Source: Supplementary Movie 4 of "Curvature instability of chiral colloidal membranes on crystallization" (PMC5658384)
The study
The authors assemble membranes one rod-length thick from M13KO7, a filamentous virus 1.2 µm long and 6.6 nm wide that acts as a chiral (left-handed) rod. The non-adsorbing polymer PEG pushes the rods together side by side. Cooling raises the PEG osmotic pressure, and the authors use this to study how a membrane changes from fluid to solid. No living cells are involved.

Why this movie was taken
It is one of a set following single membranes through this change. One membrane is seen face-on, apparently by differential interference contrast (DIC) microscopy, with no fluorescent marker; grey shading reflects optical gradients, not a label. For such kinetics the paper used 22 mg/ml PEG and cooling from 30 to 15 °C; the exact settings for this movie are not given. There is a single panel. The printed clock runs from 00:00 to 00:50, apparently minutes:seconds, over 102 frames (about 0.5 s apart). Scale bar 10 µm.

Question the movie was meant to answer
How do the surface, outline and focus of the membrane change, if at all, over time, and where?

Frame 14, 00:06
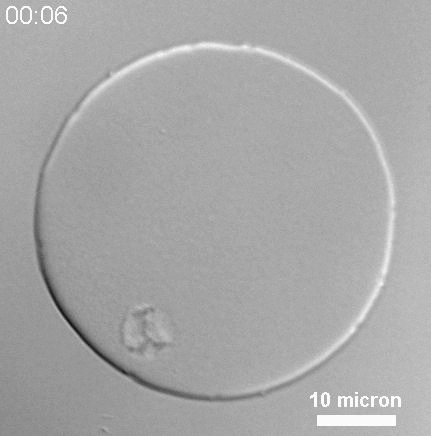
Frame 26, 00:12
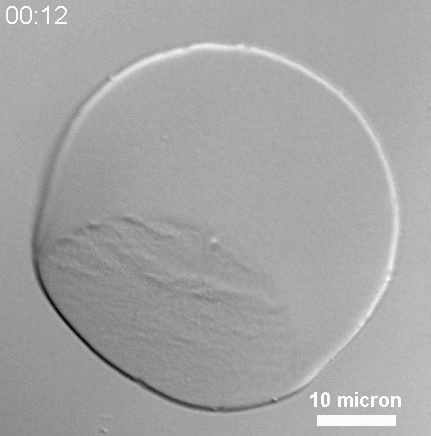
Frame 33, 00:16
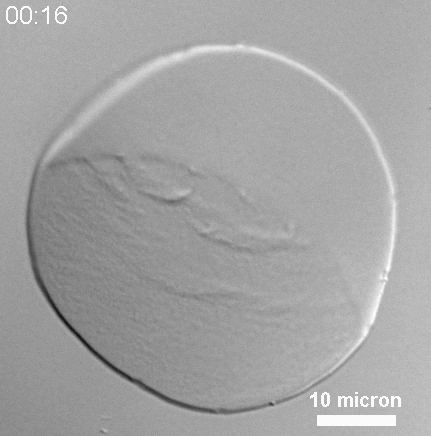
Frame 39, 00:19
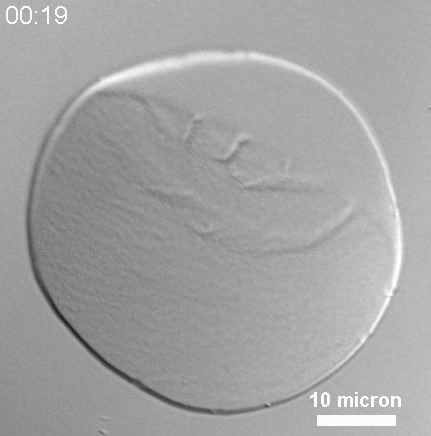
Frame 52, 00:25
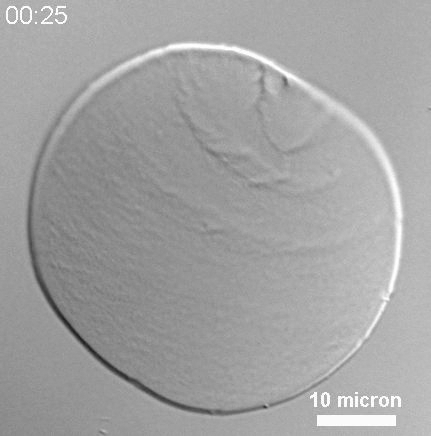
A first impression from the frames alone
The fluid edge deforms far ahead of the solid front and snaps back as the front passes. Frames show rim next to smooth, unsolidified membrane straightening, drawing in and broadening well before the rough front reaches it; the blurred stretch at frames 29-39 is roughly 10-20 µm long. A sharp bend rides with the front contact, and rim behind it is sharp and lies further out. The right flank also straightens and broadens near its contact (about frames 29-38), but less. A fluid layer does not resist in-plane shear, so such reach is not expected from simple local freezing (established knowledge). Inference: the solid tilts or curves at its boundary and the attached fluid lifts like a flap, with line tension pulling its edge into a chord. The blur would then be a travelling out-of-plane wave driven by the front. DIC does not tell whether the two flanks lift the same way or in opposite senses; opposite senses would suggest twist or saddle bending from rod chirality.

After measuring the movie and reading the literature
Liquid rim deforms ahead of the freezing front
In one floating sheet of virus rods that was followed as it froze, the rim of the part that was still liquid drew in by about 1.5 micrometres and blurred up to about 18 micrometres ahead of the solid, on one side, and that travelling dent stayed as the sheet's final pucker.

Height was not measured, so whether the rim truly lifts is untested. What can be tested is whether the liquid part of a freezing virus-rod membrane deforms before the crystal arrives. On one flank of this membrane it does.

Before freezing the rim is nearly circular, with position noise 0.07 µm and width 0.76 µm. I located the front by the roughness it leaves inside the membrane, independently of the rim. On the left flank, looking from nucleus to pucker, smooth rim ahead of the front lies 1.0-1.5 µm inward and nearly twice as broad near contact in frames 32-37, fading to 0.7-0.8 µm at 14-18 µm ahead. Averaged over the flank, the dip is deepest about one second before the interior front and gone two seconds after. Farther rim keeps its width in the same frames, so focus drift does not explain it.

Two parts of the claim fail. The right flank broadens by 0.2-0.5 µm within a few micrometres but has no measurable dip. Nor does the wave simply snap back: its band runs from about 190 to 45 degrees and then stays as the permanent pucker. That continuity was followed in one membrane only.

Blur ahead of a front recurs in three of four other chiral movies: 5 and 6 by measurement, 7 by eye. The inward dip recurs in Movie 6, but in Movie 5 the blurred rim lies slightly outward. Movie 2 shows local blur without a clear lead. In the single near-achiral membrane non-rigid deviation stays within 0.17 µm SD, against 0.48-0.70 µm here; it is smaller and appears to freeze in many places, so this does not isolate chirality.

Out-of-plane bending reaching into the fluid is the best reading, inferred rather than shown. Flat retraction would not blur the rim, and projected area grows about 6 percent. The reach is not strange: fluid sheets resist bending, and in lipid vesicles solid plates interact through bent fluid over tens of micrometres, while growing crystals push curvature into the fluid around them.

The paper reports the final buckle, its growth with size and its need for chirality, but dates macroscopic buckling to after transformation. Text and Figs 2-4 do not describe the travelling dent; searches found no direct match. It is a modest addition: a known buckle that, at least once, begins early. Fast two-plane imaging of several single-nucleus membranes of each handedness would settle height and flank choice.

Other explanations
(1) Flat in-plane retraction: freezing draws in material and the near fluid rim recedes. For: SAXS spacing falls from 11.74 to 10.03 nm (different PEG levels), and rim is kinked at the contact. Against: does not explain blur or shading; one-sided; projected area rises about 6 percent, 1577 to 1679 µm2, itself unexplained. About 0.15 alone; may contribute to the dip.
(2) In-plane line-tension balance at the contact. A flat fluid rim at rest should be one arc of constant curvature; the far rim keeps its arc within about 0.1 µm while the near rim dents. About 0.04 alone.
(3) Focus or stage drift. Against: far rim width unchanged in the same frames. Below 0.02 in the main movie; in Movies 2 and 10 focus does vary.
(4) DIC contrast changing as the rim turns. Affects the trace near 146 and 308 deg, where contrast changes sign, but the blur continues through bright angles (80-130 deg). About 0.04.
(5) Whole membrane tilting, or one flank held by glass. A sub-case of out-of-plane motion that would explain left-right asymmetry; not excluded. Edge-on membranes wrinkle similarly without a glass floor.

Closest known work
Nearest: PMC5658384 (source, opened). Same membranes, same final buckle and chirality dependence; it places global buckling after completion. Left as new: rim deformation in still-fluid membrane ahead of the front and, in one membrane, its continuity with the final pucker.
PMC11043355 (opened, passages): 2D crystals growing in fluid lipid vesicles push Gaussian curvature into the surrounding fluid, tangent continuous at the boundary. Same principle; differs in closed lipid vesicle, no free edge, no travelling dent.
PMC11358708 (opened, passages): plates in fluid vesicles interact through bent fluid over up to tens of micrometres. Same long reach; differs in static plates, no front or rim.
Other searches found no colloidal-membrane paper on this; work outside the open subset was not covered.

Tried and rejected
Rim-curvature kink finder locked onto contrast-sign changes near 146-150 and 304 deg. Contiguous-texture contact finder failed; replaced by interior roughness arrival. Wide-margin tracker lost cropped rim in Movies 5-7; repeated with narrower margin. Movie 5 values at 70-100 deg, frames 130-150, contain tracker jumps and were not used. Tilt sign from DIC shade: not possible. Flank handedness across movies: several nuclei make the flank ambiguous, so not claimed. Area gain of 6 percent noted, not explained.

